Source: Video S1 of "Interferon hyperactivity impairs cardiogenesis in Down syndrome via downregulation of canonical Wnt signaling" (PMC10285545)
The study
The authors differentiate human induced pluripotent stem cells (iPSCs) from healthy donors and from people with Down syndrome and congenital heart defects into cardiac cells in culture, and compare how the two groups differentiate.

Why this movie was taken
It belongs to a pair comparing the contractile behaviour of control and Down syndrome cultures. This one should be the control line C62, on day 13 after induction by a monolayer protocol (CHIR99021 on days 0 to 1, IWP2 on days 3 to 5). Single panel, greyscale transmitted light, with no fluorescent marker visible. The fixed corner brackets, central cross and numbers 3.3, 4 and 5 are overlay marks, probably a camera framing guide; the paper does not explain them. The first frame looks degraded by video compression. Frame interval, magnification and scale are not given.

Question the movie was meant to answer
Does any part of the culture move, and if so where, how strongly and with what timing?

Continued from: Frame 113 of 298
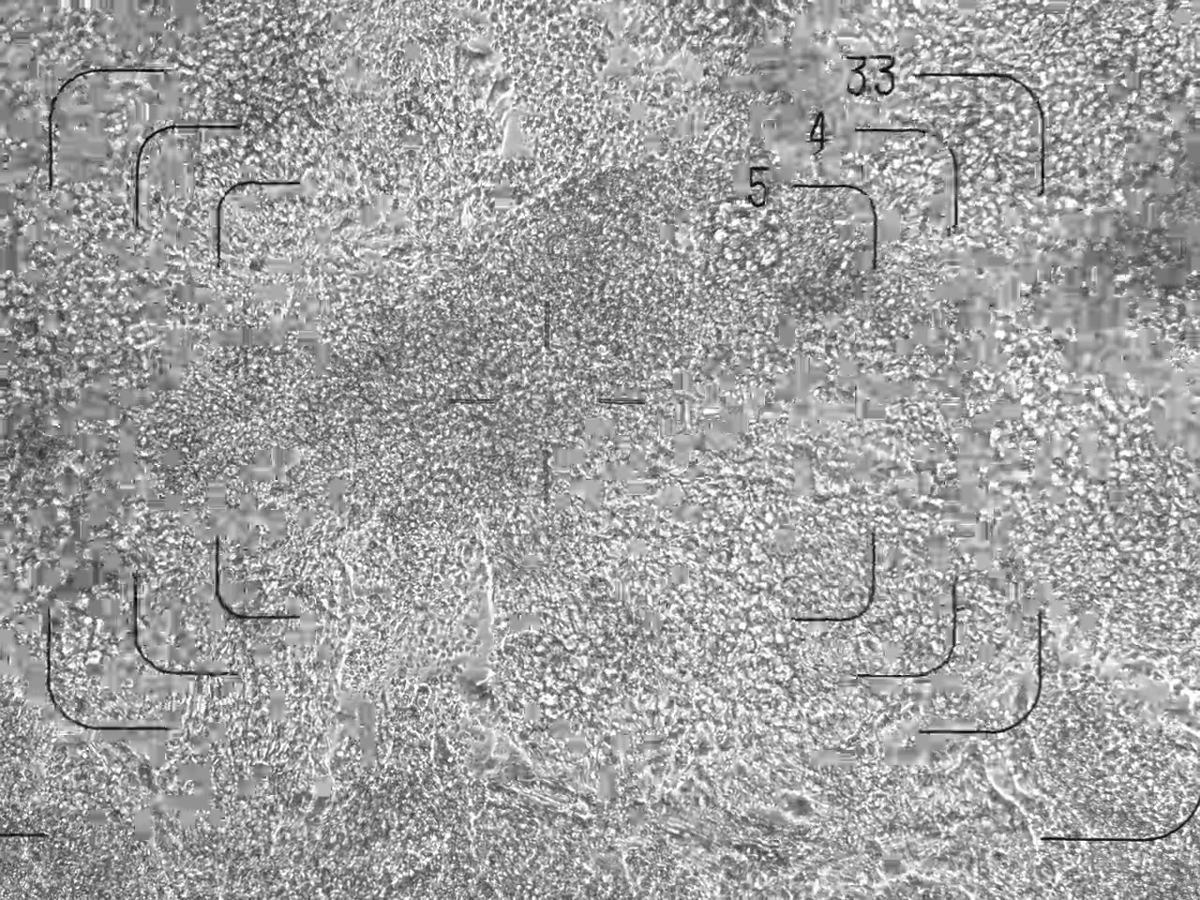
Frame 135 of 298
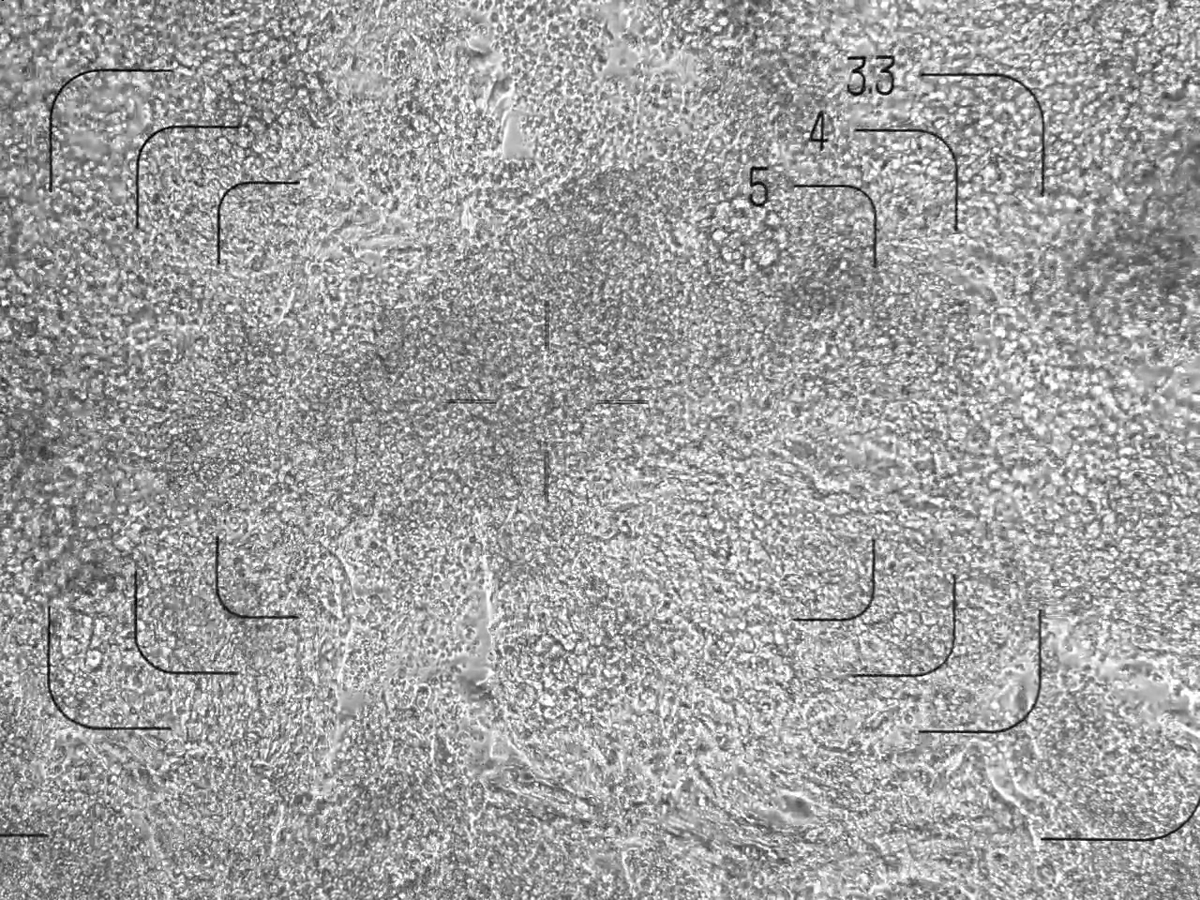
The sheet returns fully to rest, with no third contraction visible. The last traces of the previous beat, in the granular tissue and lower left flank, disappear by about frame 120; thereafter the dark oval body among the wavy strands, the upright ridge and the rounded-cell cluster keep the positions they held before either beat, while fine texture returns gradually as compression clears. The cardiomyocytes are therefore probably in diastole again, with low calcium keeping most myosin off actin.

The return to an identical layout after two beats shows that the sheet stores and gives back the deformation elastically, with stable adhesions between cells and to the dish. A long rest after each contraction suits slow pacemaking, perhaps by a few weakly automatic cells. If the interval of about 70 frames holds, the next onset should come near frame 168; two onsets cannot yet establish that rhythm.

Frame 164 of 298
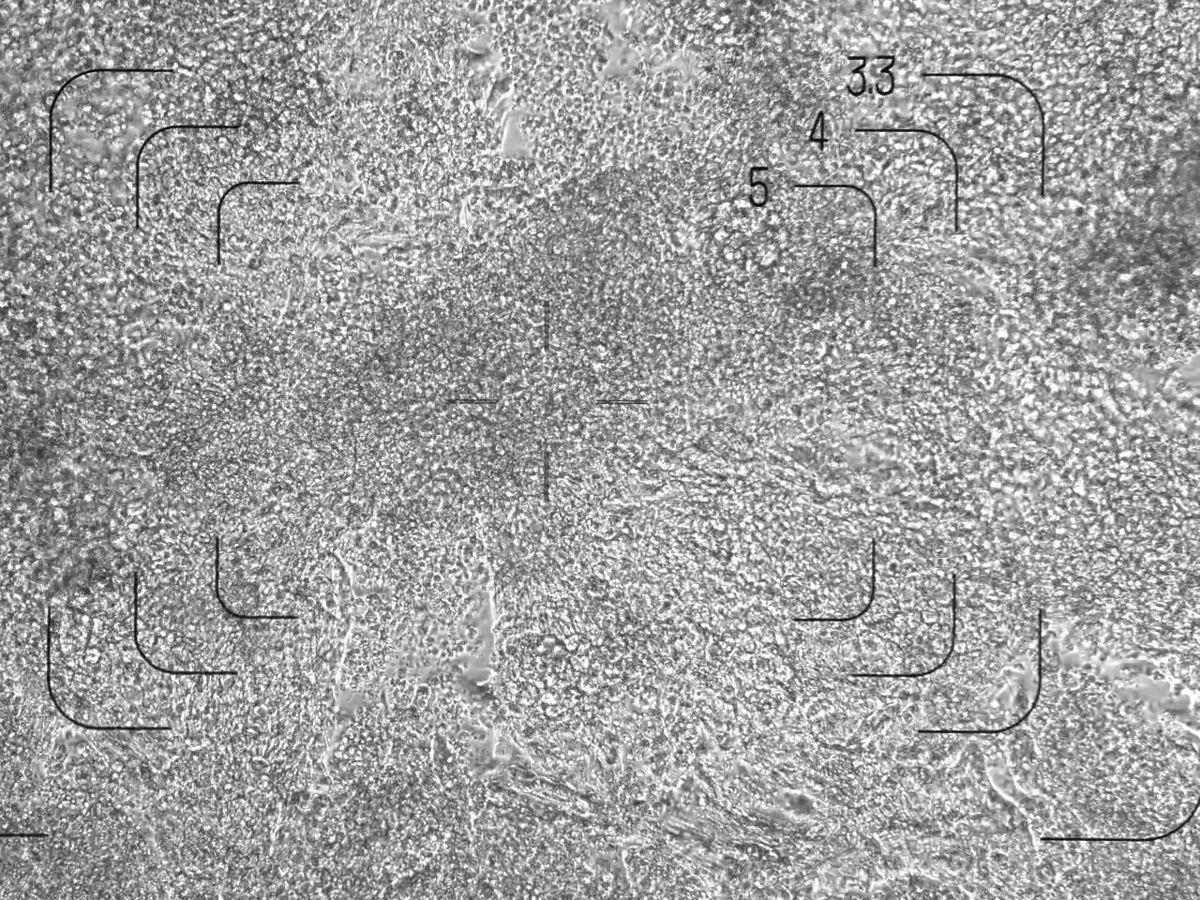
The sheet begins a third contraction. The tissue rests through frame 162, the flanks stir at 163, the left more than the right, and by 164 cells across nearly the whole sheet are moving. The lower left flank and the granular tissue right of the centre again draw toward their own patches, and the dark oval body among the wavy strands starts up toward the granular tissue. The rounded-cell cluster and top smooth patches have barely started, and the far right smooth patch is still.

The onset comes about 66 frames after the second, slightly earlier than I predicted, so the sheet beats slowly and fairly regularly. Spontaneous depolarisation has probably reached threshold again, releasing calcium and shortening coupled cardiomyocytes. The regions start in the same relative order as in the previous beat, so the impulse probably arrives by the same route. Relaxation is not yet visible.

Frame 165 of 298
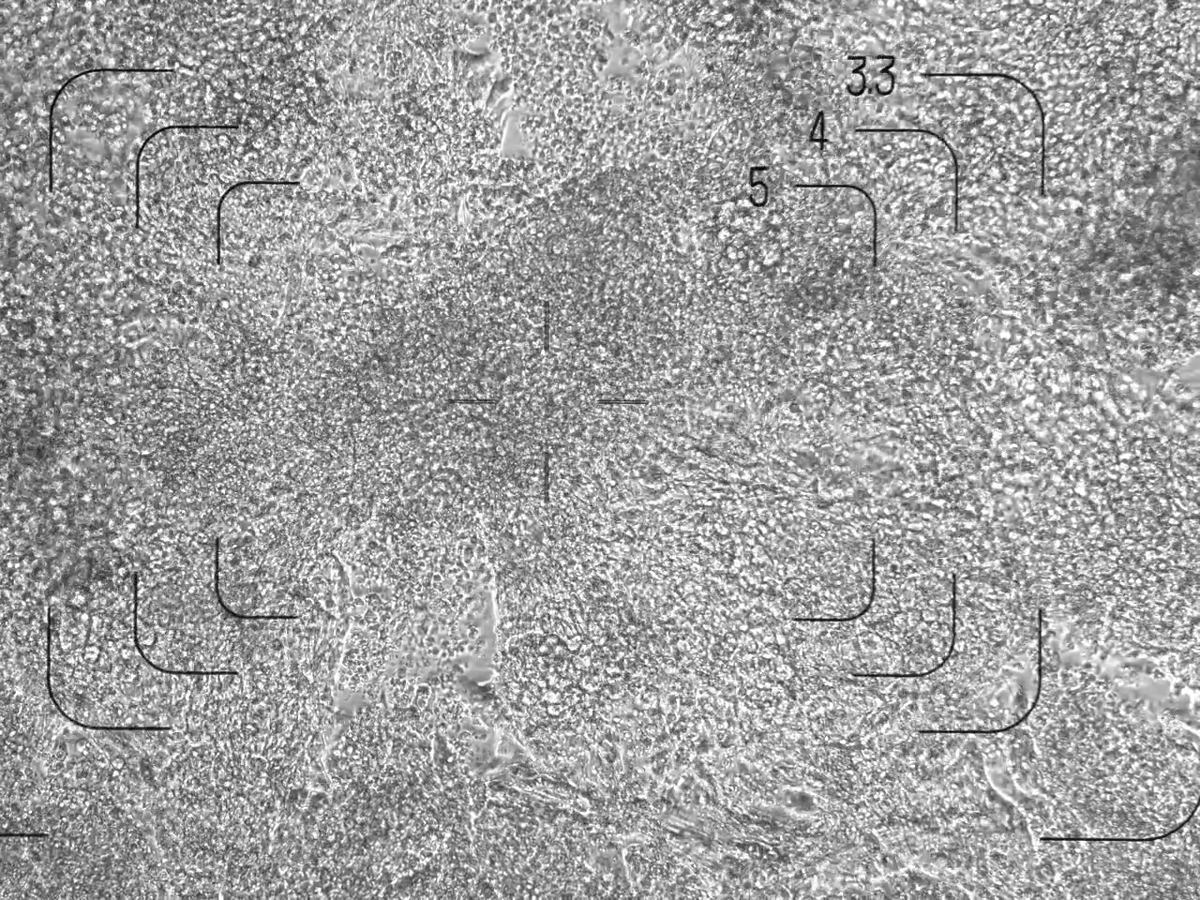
The third contraction is in its fast shortening phase, with cardiomyocytes probably loaded with calcium. Within one frame the granular tissue right of the centre draws in strongly, the dark oval body moves clearly up toward it, and the lower left flank pulls further into its own patch; fine parallel lines appear beside the upright ridge, much as they did at frame 99. The rounded-cell cluster and the ridge are carried along, while the smooth patches near the top move only slightly.

The same displacements at the same stage, 66 frames apart, show that each impulse recruits the same contractile cells and loads the same neighbours along a repeatable path, as expected of tissue held by stable adhesions. The parallel lines are probably cells or matrix wrinkled or stretched by that pull. The origin of the impulse is not visible, and release has not begun.

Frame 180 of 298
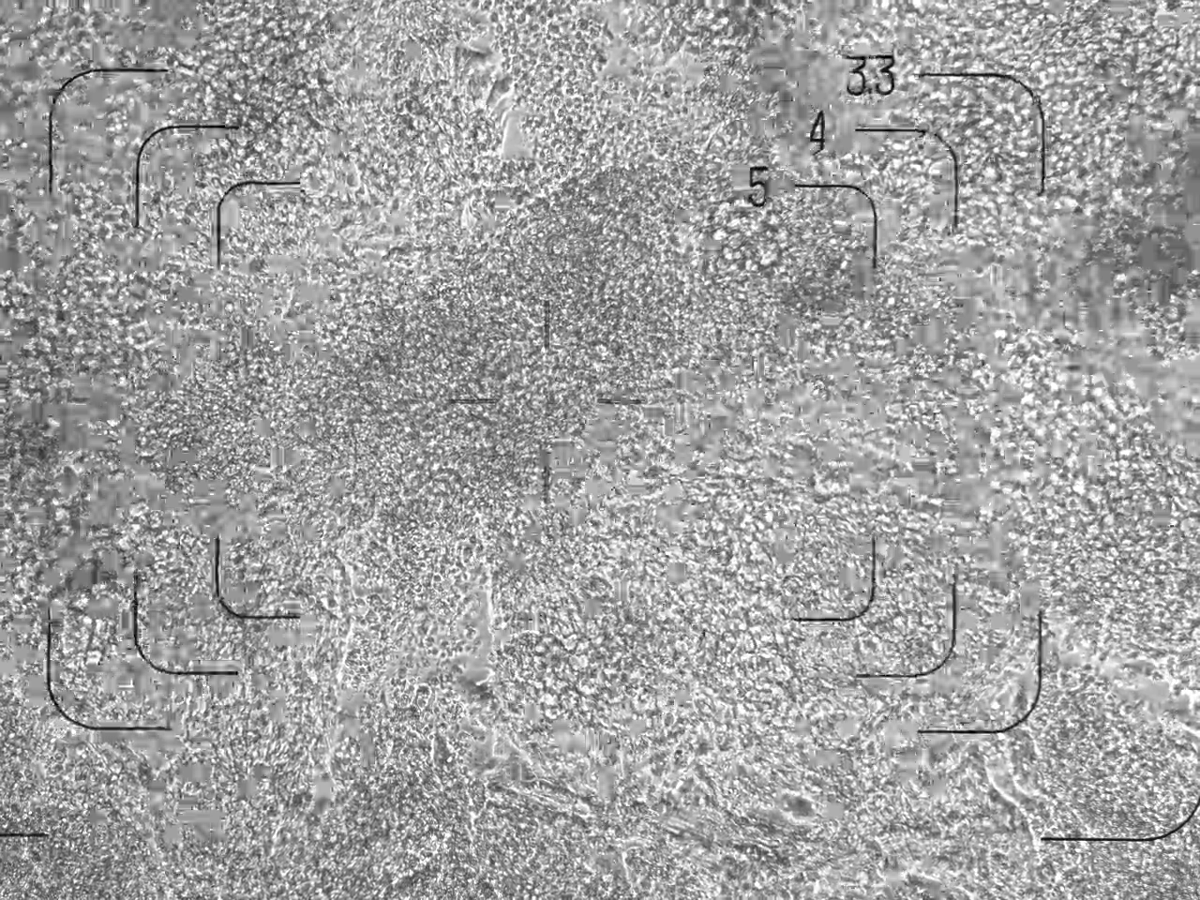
The third contraction holds and then relaxes. The cells finish shortening by about frame 167, stay almost motionless through 171, and go back between 172 and 179; the dark oval body, the upright ridge and the rounded-cell cluster all return nearly to their resting places. The still period is thus a held contraction, probably a calcium plateau that keeps cross-bridges engaged, and the later movement is release.

The flanks let go first, both within about a frame, and the central and granular tissue about three frames later. This is the pattern of the first two beats, so regional differences in contraction duration look like a stable property of the sheet. As before, part of the right flank slides further in its contraction direction before returning, probably because opposing cells relax sooner. The central dark band moves little throughout, and the far right smooth patch almost not at all. Longer local calcium transients or a mechanical tug between unequal neighbours could both set the order.

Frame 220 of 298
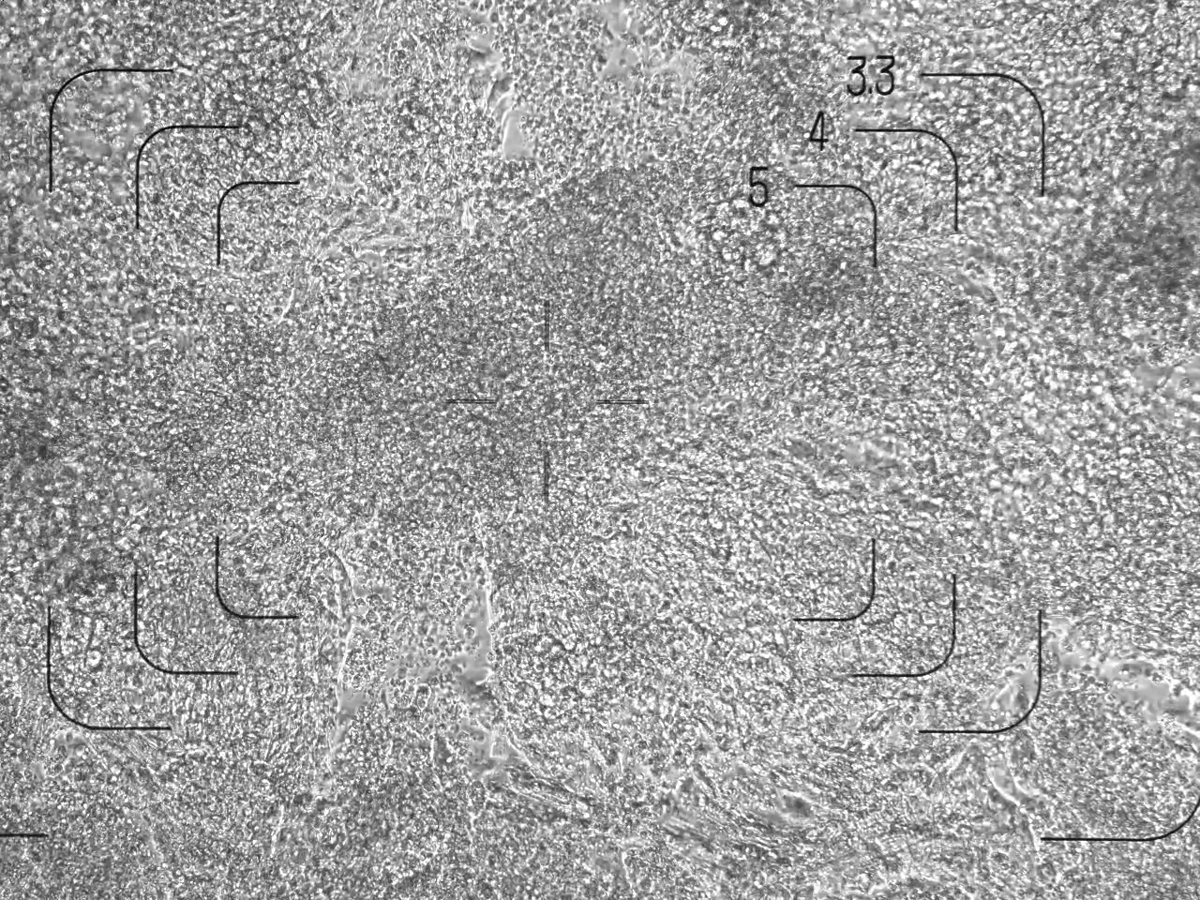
The sheet is back at rest, and no fourth contraction is visible. From about frame 187 its cells are within a trace of their resting places, and the dark oval body among the wavy strands, the upright ridge and the rounded-cell cluster then hold their positions exactly; the rest is texture slowly clearing. The moving phase, some 16 frames from first pull to last release, is short compared with a quiet phase of at least 33 frames, as expected if cardiomyocytes spend most of each cycle in diastole. Their calcium is then probably low, while pacemaker currents slowly drift toward threshold. Return to the same layout after three beats also fits elastic recoil rather than crawling or detachment.

Streaks right of the centre sharpen again without movement, so they belong partly to the resting architecture and are only accentuated by each pull. Onsets have come about 71 and 66 frames apart; if that spacing holds, the next should start near frames 229 to 234.

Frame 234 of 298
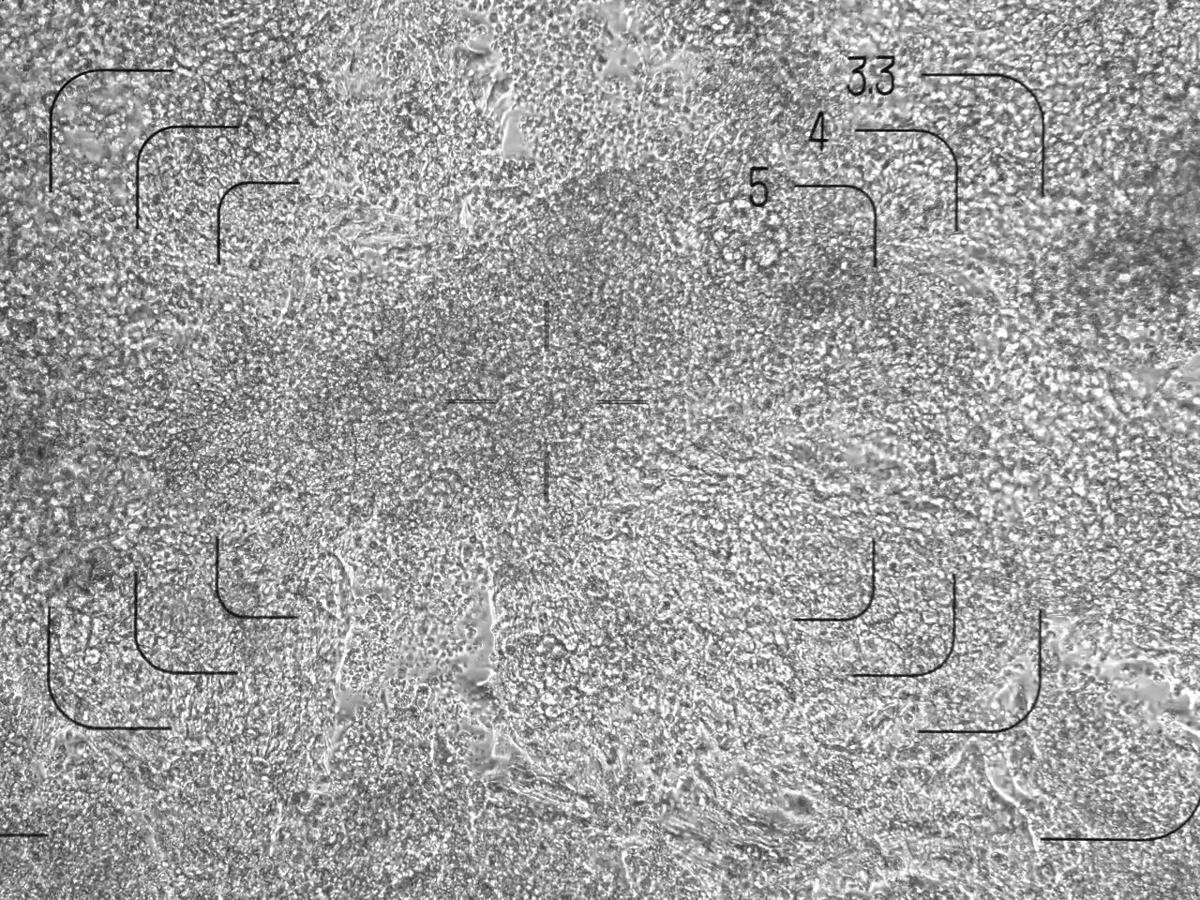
The sheet begins a fourth contraction. The cells rest through frame 232, the left flank stirs faintly at 233, and by 234 nearly the whole sheet is moving. In the left flank a distinctive ring-shaped cell and its elongated neighbour shift with the surrounding granules, the granular tissue right of the centre starts to draw in, and the dark oval body among the wavy strands begins to move up toward it. The rounded-cell cluster and top smooth patches have barely started, and the far right smooth patch is still.

Coupled cardiomyocytes have probably reached threshold again, releasing calcium and shortening. The onset comes about 70 frames after the third, within the range predicted from the earlier spacings, so the rhythm is slow and fairly steady. The regions again start in almost the same relative order, which suggests that the same pacemaking area, or at least the same route of spread, has driven every beat so far.

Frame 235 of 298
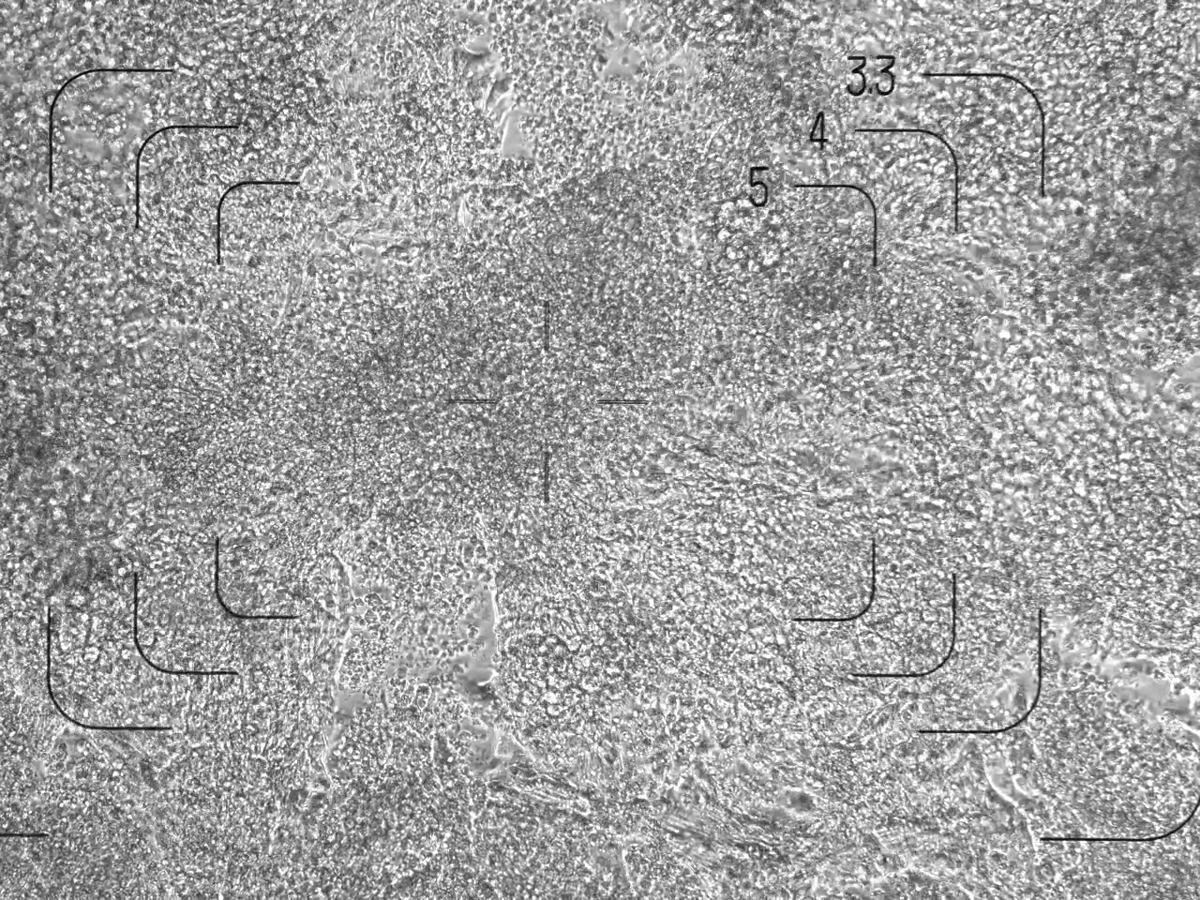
The fourth contraction is in its fast shortening phase, and the granular tissue right of the centre draws inward from both sides. Within one frame the dark oval body among the wavy strands moves clearly up toward this tissue, while cells and a small smooth patch above it slide down toward it, with the framing marks fixed. Opposed movement means local shortening. The lower left flank simultaneously gathers into its own patch, and the rounded-cell cluster and upright ridge are carried along.

Fine parallel lines reappear beside the upright ridge, as at frames 99 and 165, so they accompany shortening and are probably cells or matrix wrinkled or stretched by it. Spacings of 71, 66 and 70 frames, with the same displacement each time, point to one contractile network pulled along the same path by every impulse. Calcium is probably high and cross-bridges are cycling in the coupled cardiomyocytes. Release is not yet visible.

